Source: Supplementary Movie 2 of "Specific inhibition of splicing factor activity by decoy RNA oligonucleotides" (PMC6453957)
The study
The authors design short single-stranded RNA oligonucleotides with 2'-O-methyl modification, made of repeats of the motif recognised by one splicing factor, and test them as decoys in cultured cells and animals. RBFOXi is the decoy designed for RBFOX1/2.

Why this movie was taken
It is one of three time-lapse movies following Cy5-labelled RBFOXi together with dextran in living cells after transfection (Lipofectamine 2000). The cells are human U87MG glioblastoma cells according to the related text. The colour key is not given: red is probably Cy5-RBFOXi, green probably the dextran (apparently the endosome marker), and blue probably a nuclear stain. Single merged panel, 24 frames. The file description says 21.5 h post transfection, probably the end point, with a gap between 10 and 12.5 h because focus was lost; start time, frame interval and scale are not stated, and there is no printed clock.

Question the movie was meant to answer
Where is the oligonucleotide in the cells over the hours after transfection, and how does its position relate to that of the dextran-labelled compartments?

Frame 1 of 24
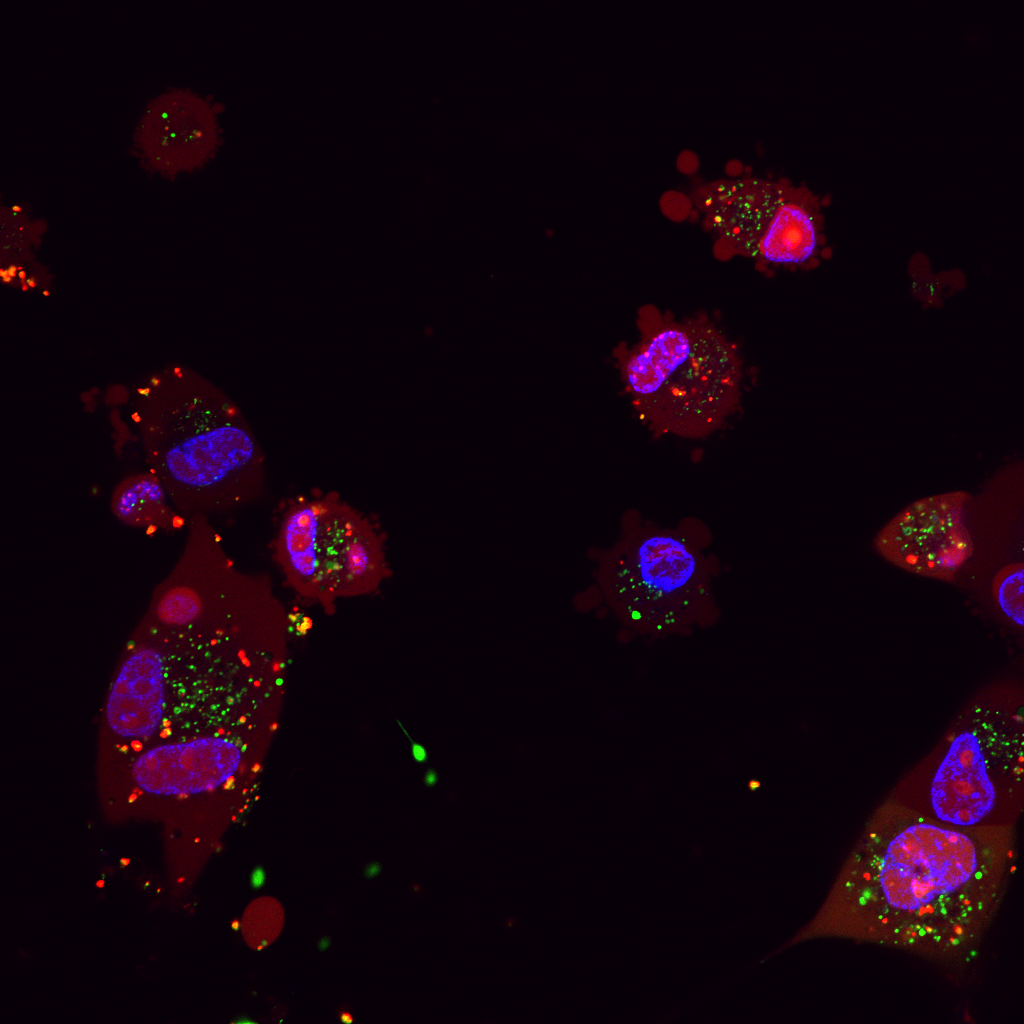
These glioblastoma cells are taking up a short RNA decoy that must reach the nucleus, where RBFOX proteins mostly regulate splicing, to compete with their pre-mRNA targets. Lipofectamine complexes usually enter by endocytosis, and cargo that fails to cross the endosomal membrane tends to end in lysosomes. Dextran, itself membrane-impermeant, fills that route, so the movie can test whether RBFOXi stays with it or escapes. I assume the probable channel assignments hold.

Delivery is already well under way. RBFOXi sits in bright clumps, many along cell margins and probably complexes bound to or just inside the membrane. Dextran fills many small vesicles clustered beside the nuclei, as endosomes and lysosomes often are. About half of the RBFOXi puncta coincide with dextran, more than chance but far from all, so trafficking overlaps only partly. RBFOXi also spreads diffusely through cytoplasm and into nuclei, with brighter intranuclear patches that may be nucleoli, suggesting that some has left vesicles; freed Cy5 could look the same. Cells differ greatly: one rounded cell near the field's centre holds little RBFOXi anywhere, although its nucleus is still about twice as bright as its cytoplasm, while two cells above it have strongly loaded nuclei. A blebbing cell on the left has a loaded main nucleus and a smaller loaded second one. Several cells are rounded and blebbing, perhaps from transfection stress or incomplete spreading, so high nuclear signal there could partly reflect damaged membranes.

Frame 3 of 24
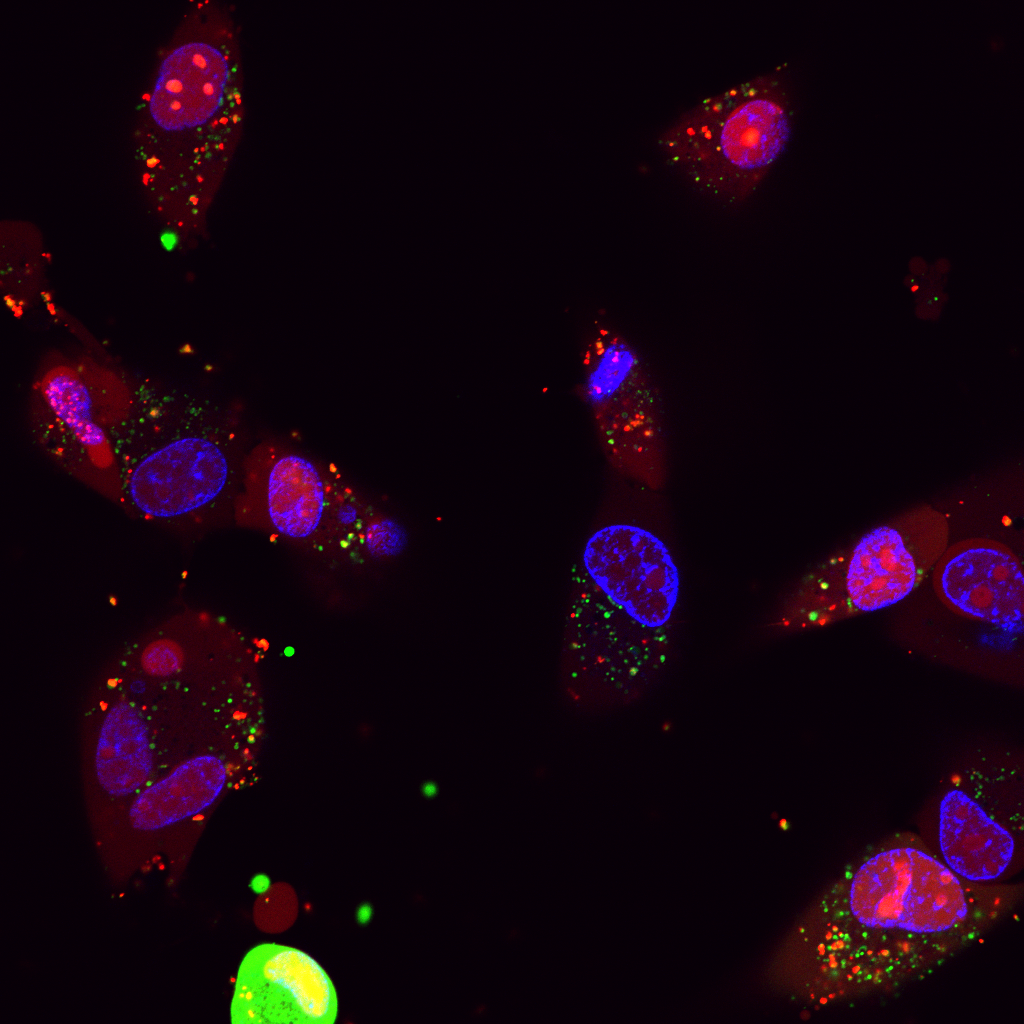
The cells that were rounded and blebbing have recovered their attachment: they withdraw their blebs, flatten and elongate, probably as actin re-anchors to the membrane and adhesions form. Nuclear RBFOXi meanwhile follows two courses. The uppermost strongly loaded cell keeps it through this change while its dextran stays in puncta, which weakens the damaged-membrane explanation raised earlier. The loaded cell just below it loses it: diffuse nuclear RBFOXi falls by more than half, nearly to the cytoplasmic level, while the chromatin condenses and a few foci remain. Dextran stays in vesicles there, so retention or the nuclear envelope has probably failed rather than the plasma membrane. The small second nucleus of the left-hand cell also dims while its main nucleus does not. The poorly loaded cell spreads and its nucleus broadens without brightening, despite many dextran vesicles, so taking up fluid does not by itself deliver the decoy.

In a newly spread cell, RBFOXi marks four discrete nuclear bodies, probably nucleoli; its nucleus was out of plane at first, so arrival cannot be timed. Another cell at the left brings a compact, loaded nucleus into view, with an RBFOXi-filled end that contains no visible chromatin. One cell, mostly out of view before, has dextran flooding cytoplasm and nucleus around dark vacuoles. It has probably lost membrane integrity, so its nuclear RBFOXi should not count as endosomal escape.

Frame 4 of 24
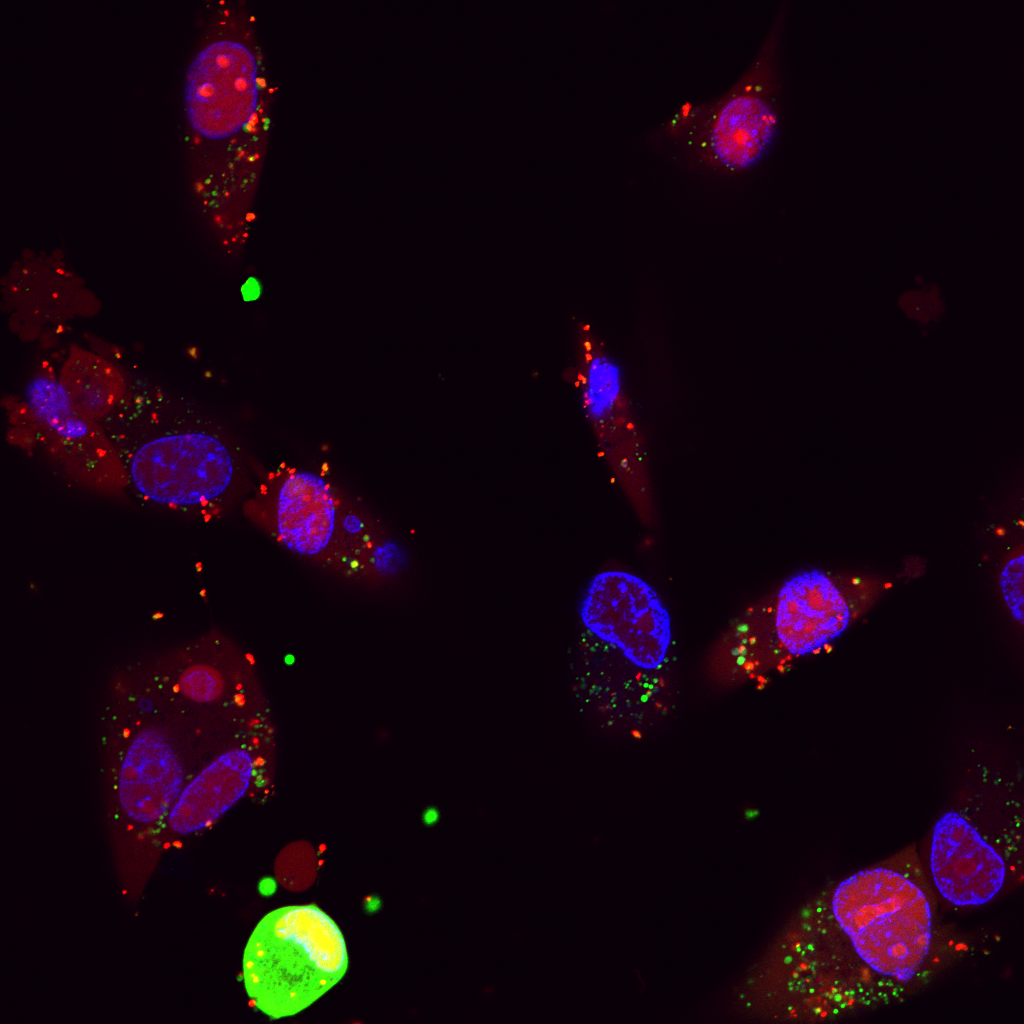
The cells are now migrating, and most carry their nuclear RBFOXi with them. The well-loaded cell that touched a neighbour reverses polarity: its former narrow end becomes a broad front and its other end a thin tail, as the two cells separate. This could be contact inhibition of locomotion, though one interval cannot show that. Its nucleus keeps RBFOXi in probable nucleoli, while larger dextran vesicles and RBFOXi clumps gather beside the nucleus, only some overlapping.

One nucleus loses its decoy abruptly. In the left-hand cell whose compact nucleus had just appeared loaded, diffuse nuclear RBFOXi falls from about twice the cytoplasmic level to parity and the chromatin-free end vanishes, although the chromatin stays in focus; the cell margin is blebbing. This fits rupture of the nuclear envelope, which in other cells mixes nuclear with cytoplasmic contents and often accompanies nuclear blebs (PMC7529418), but no envelope marker shows it. Dextran does not flood this cell.

The poorly loaded cell still shows only faint nuclear RBFOXi, yet that is more than twice its fainter cytoplasm, although its dextran vesicles remain abundant. Nuclear entry therefore seems to work, and escape from vesicles, or how much complex it took up, may be limiting. The dextran-flooded cell stays flooded and rounded, consistent with lasting membrane damage.

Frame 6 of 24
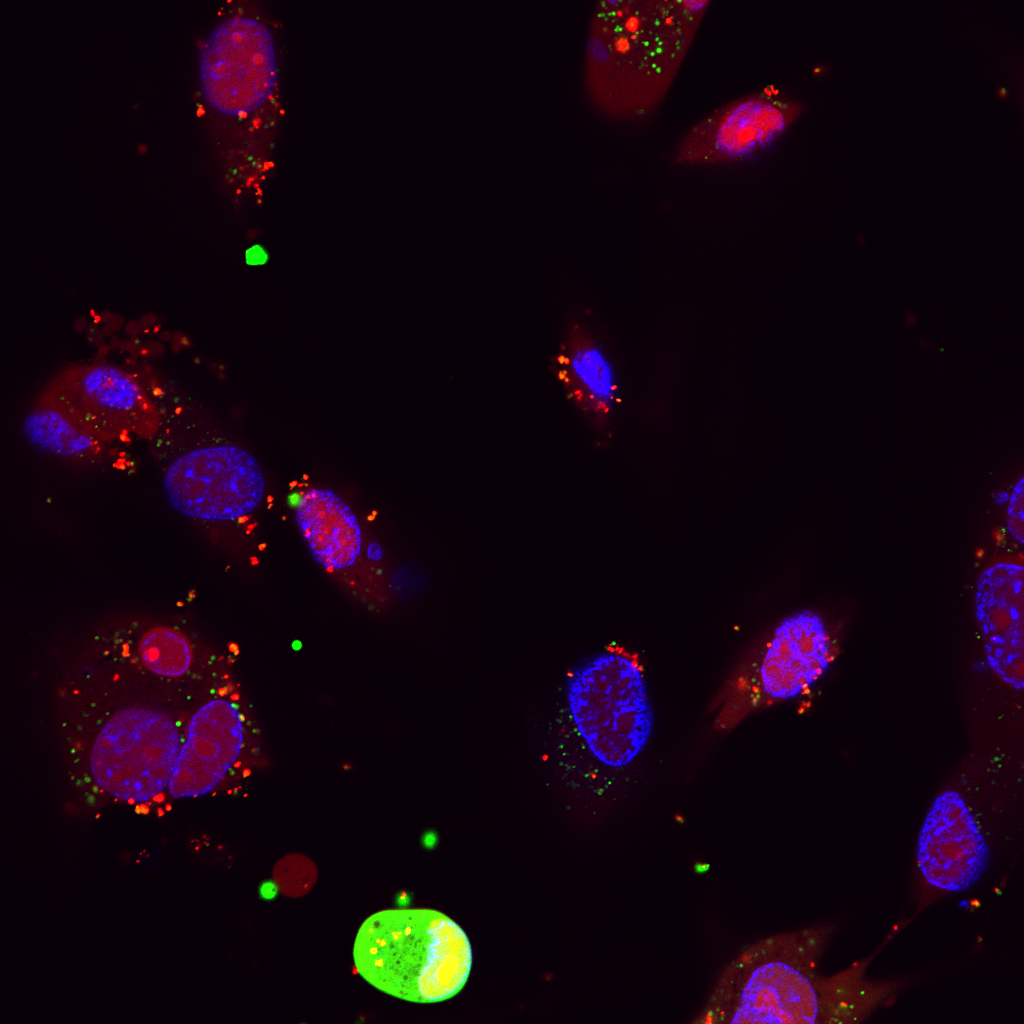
The decoy and dextran still occupy largely different compartments. The poorly loaded cell makes this clearest: its small dextran vesicles stay on one side of the nucleus, while RBFOXi clumps gather against the other over both intervals. This cell moves dextran side first, so surface-bound complexes may be swept rearward or newly captured there. Its nucleus remains RBFOXi-poor, so having complexes nearby is not enough.

In the apparently trinucleate cell, the smallest nucleus now shows a bright RBFOXi body, probably nucleolar, and stays brighter than the larger two. If all three share cytoplasm, import or retention must differ between nuclei. Other nuclei dim or brighten with focus, so these changes do not show loss or gain.

The cells keep remodelling: the trinucleate cell retracts its tail, leaving RBFOXi-bearing remnants, and two neighbours part but stay joined by a thin strand. The well-loaded cell's broad front has narrowed, so the polarity reversal I described may have been transient.

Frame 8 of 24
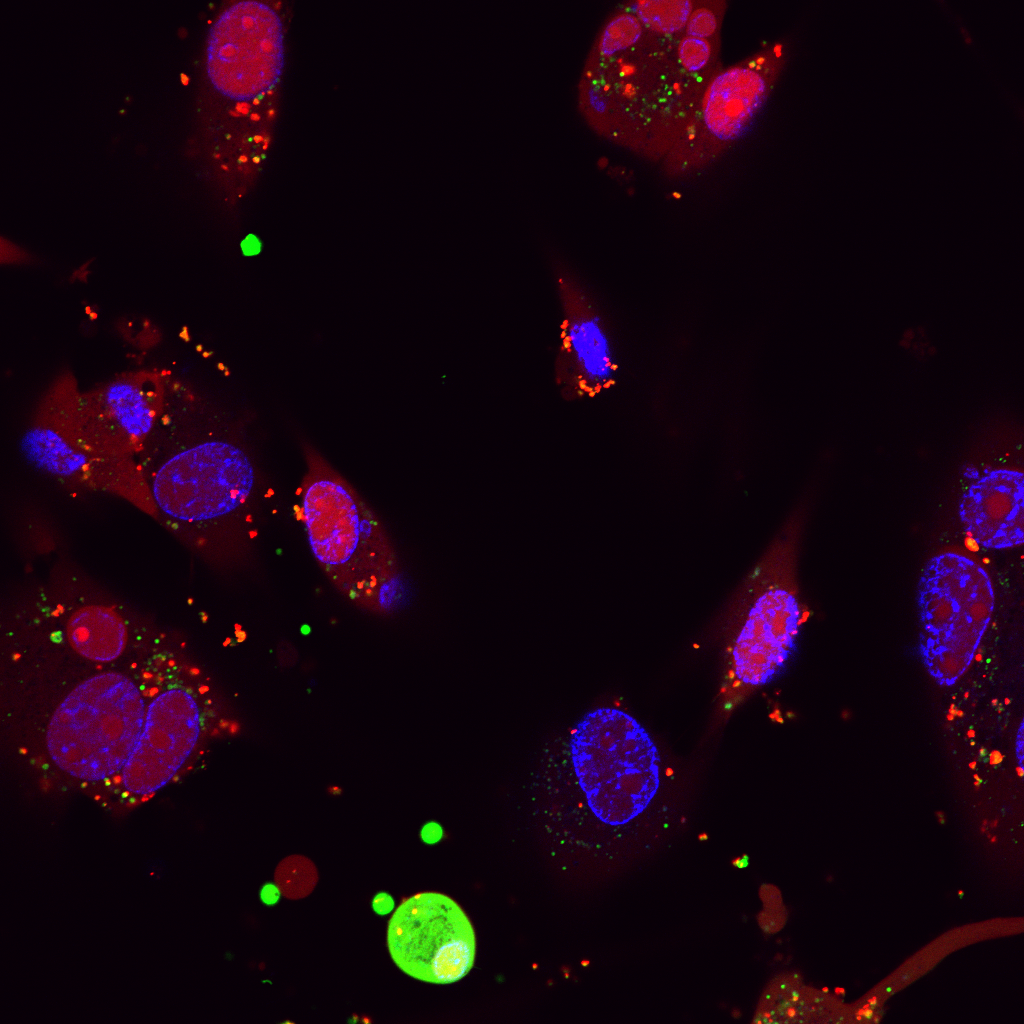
Nuclear retention and cell-surface recovery are coming apart. The left-hand cell with compact nuclei resorbs most of its blebs and spreads a broad lamella; a curved edge crossing it suggests that it may be two overlapping cells. The cytoplasm holds clear diffuse RBFOXi, and both nuclei only about match it instead of exceeding it severalfold as the loaded nuclei do. If that signal is intact decoy, leaving vesicles is not sufficient: these nuclei are not keeping it, and the one that lost its load has not refilled.

The poorly loaded cell loses most of the RBFOXi clumps capping its nucleus, mainly in the latter half of the interval. They may have dispersed, been shed or left focus, and its nucleus shows no matching gain. In the trinucleate cell, RBFOXi and dextran puncta intermingle more beside the nuclei, with some double-labelled, suggesting that part of the decoy is moving along the endolysosomal route.

A separate, multinucleate cell comes into view from the top beside the uppermost strongly loaded one, with several unequal, RBFOXi-positive nuclei. The dextran-flooded cell rounds up and its nuclear profile halves abruptly, consistent with pyknosis, although rotation could contribute.

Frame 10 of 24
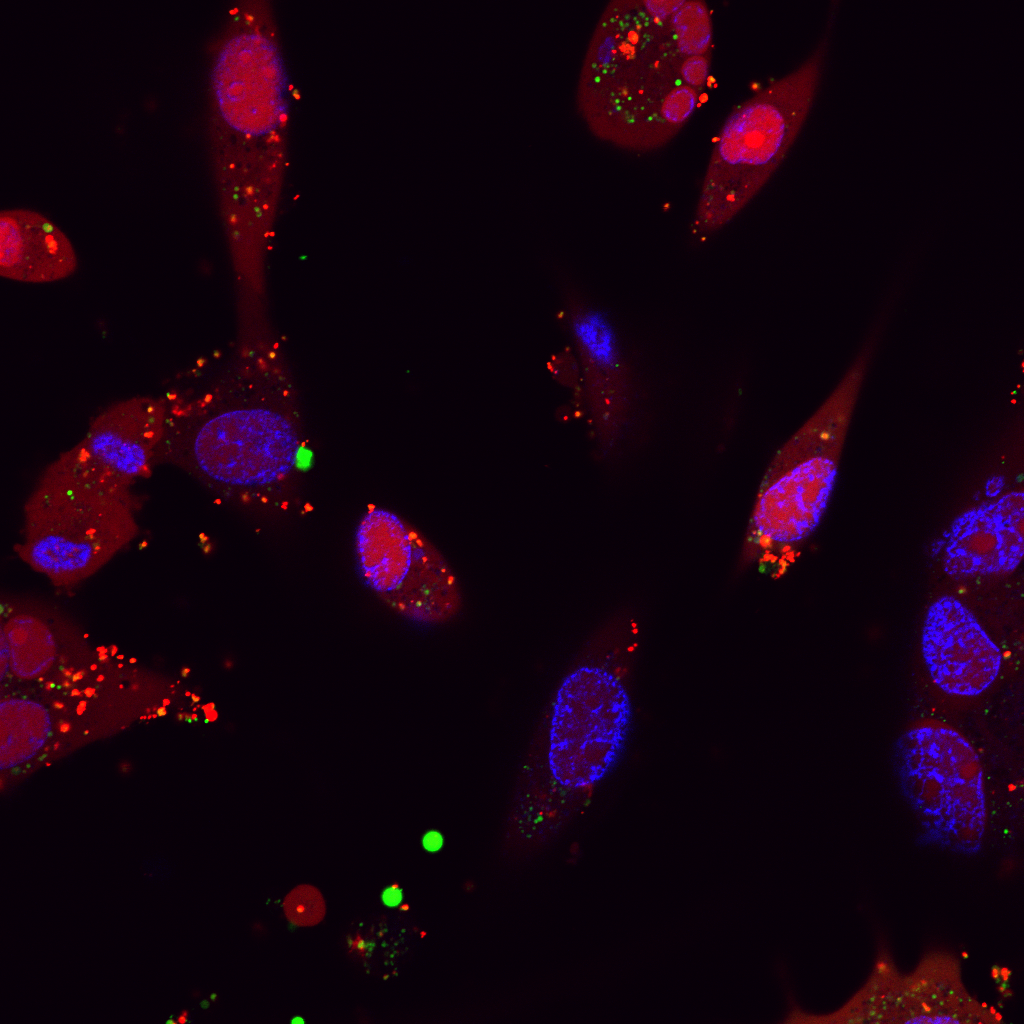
The dying dextran-flooded cell probably lyses or detaches. It loses its visible nucleus and shrinks by about a quarter at first, then in the second step disappears, leaving a patch of small RBFOXi and dextran puncta. That end supports the membrane damage I inferred, so its signal should be excluded. Several cells, above all the strongly loaded one, move much farther in the second step, which may span the documented focus gap, but the two uppermost-centre cells do not, so I would not read it as a burst of motility.

Surviving cells polarise into spindles while their decoy distribution persists. The poorly loaded cell draws out with dextran vesicles at one end and RBFOXi clumps at the other, and its nucleus stays as faint as before. Its strongly loaded neighbour separates from it, keeping its nuclear RBFOXi while clumps pile up behind the nucleus, perhaps as surface complexes swept rearward. The left-hand compact-nucleus cell now looks binucleate: its cytoplasm remains diffusely loaded, and both nuclei hold no more diffuse RBFOXi than the cytoplasm around them, so the loss of nuclear retention has lasted.

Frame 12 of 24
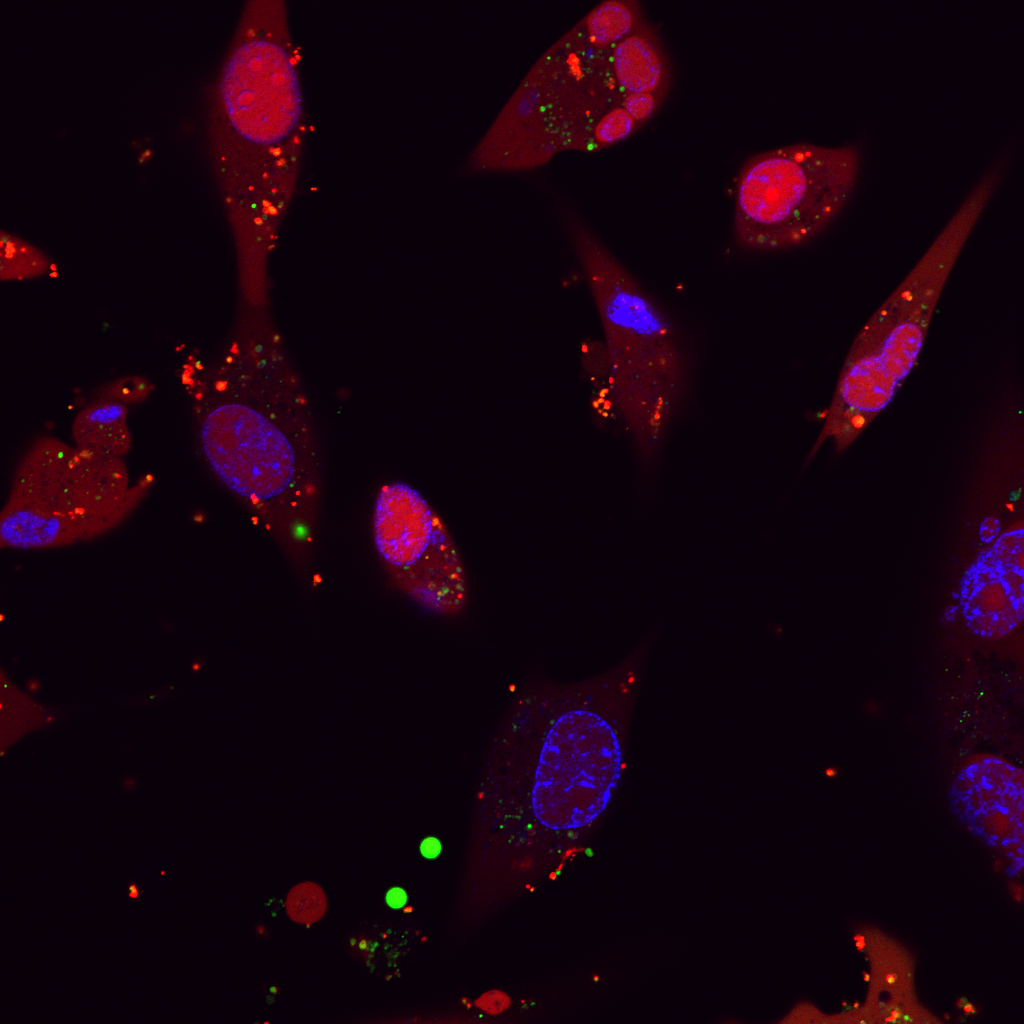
The decoy stays in nuclei while migration deforms the cells, which suggests stable retention by an intact envelope or by binding inside. The nearby spindle cell moves tip first, and in the second step its nucleus pinches into two connected lobes. Both keep RBFOXi, and with no condensed chromosomes this looks like folding or squeezing rather than mitosis. The RBFOXi clumps behind it largely vanish, leaving one large, partly dextran-labelled body; they may have been shed, compacted into endosomes or left focus.

The central cell, whose compact nucleus lost its load early, elongates and shows diffuse cytoplasmic RBFOXi. Its nucleus only about matches that cytoplasm, as in the binucleate cell, so cytoplasmic supply has not restored nuclear enrichment. The binucleate cell peels from its neighbour, and a neck now isolates one nucleus in a small lobe; late cytokinesis, fragmentation or two overlapping cells could explain this.

The poorly loaded cell spreads broadly but gains no nuclear signal. RBFOXi now also lies beside dextran vesicles at one end, so the opposite-pole arrangement was not fixed.

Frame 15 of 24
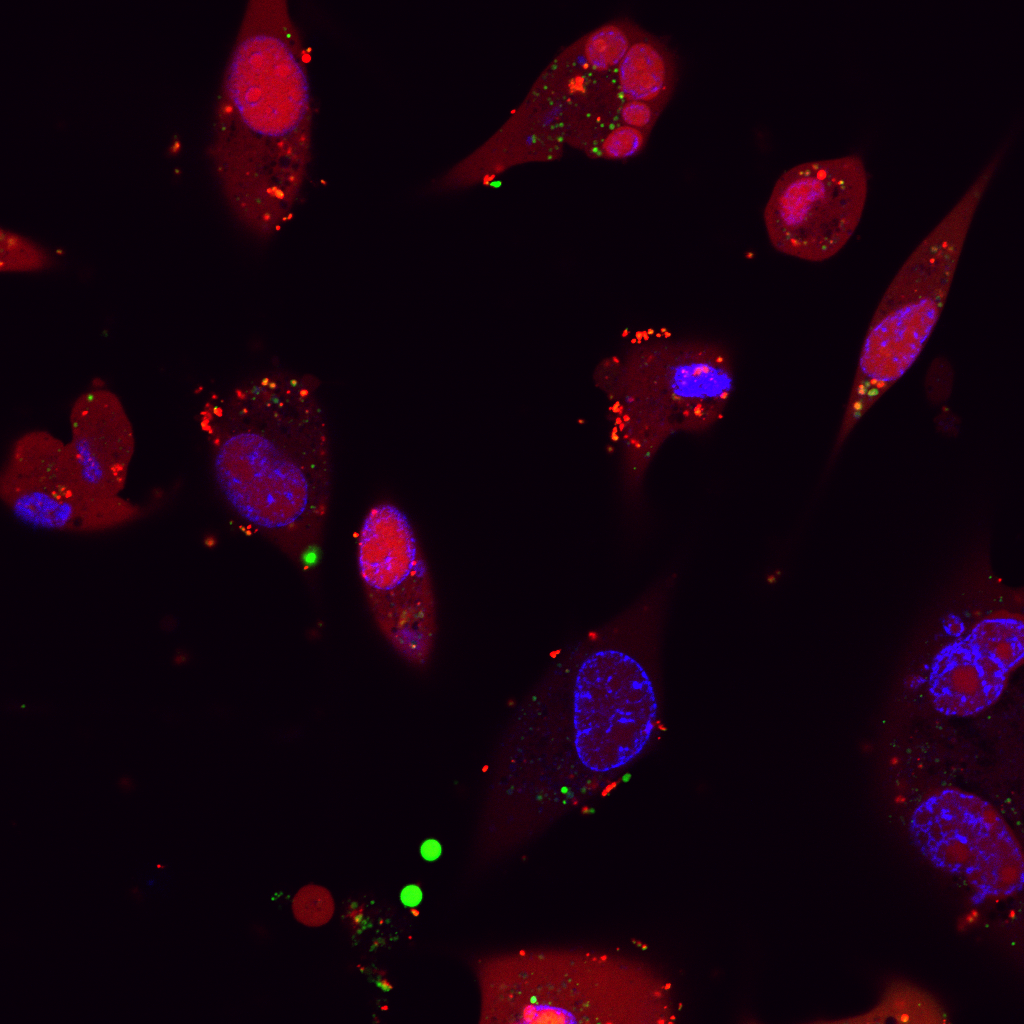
Both constrictions I flagged ease. The spindle cell's two-lobed nucleus first shows a shallower notch, then becomes a single oval that still holds RBFOXi, so it was folded or squeezed and its envelope probably stayed intact. In the left-hand binucleate cell the neck of cytoplasm widens around the isolated nucleus, so it was not a final separation, although a deep notch remains. The diffuse RBFOXi in its nuclei stays at or slightly below the cytoplasmic level, with only small foci inside.

Behind the spindle cell's nucleus, enlarged dextran vesicles gather with RBFOXi puncta, some double-labelled, probably late endosomes or lysosomes holding decoy that has not escaped.

The rounded, well-loaded cell near it changes differently: its nucleus shrinks to a kidney shape and contrasts less with the cytoplasm. Decoy may be leaking out, or the focal plane may now cut the nucleus's edge. The central cell shortens and broadens, and RBFOXi foci reappear at its compact nucleus, with little dextran in them; similar foci faded before, so these could still be overlying vesicles or complexes.

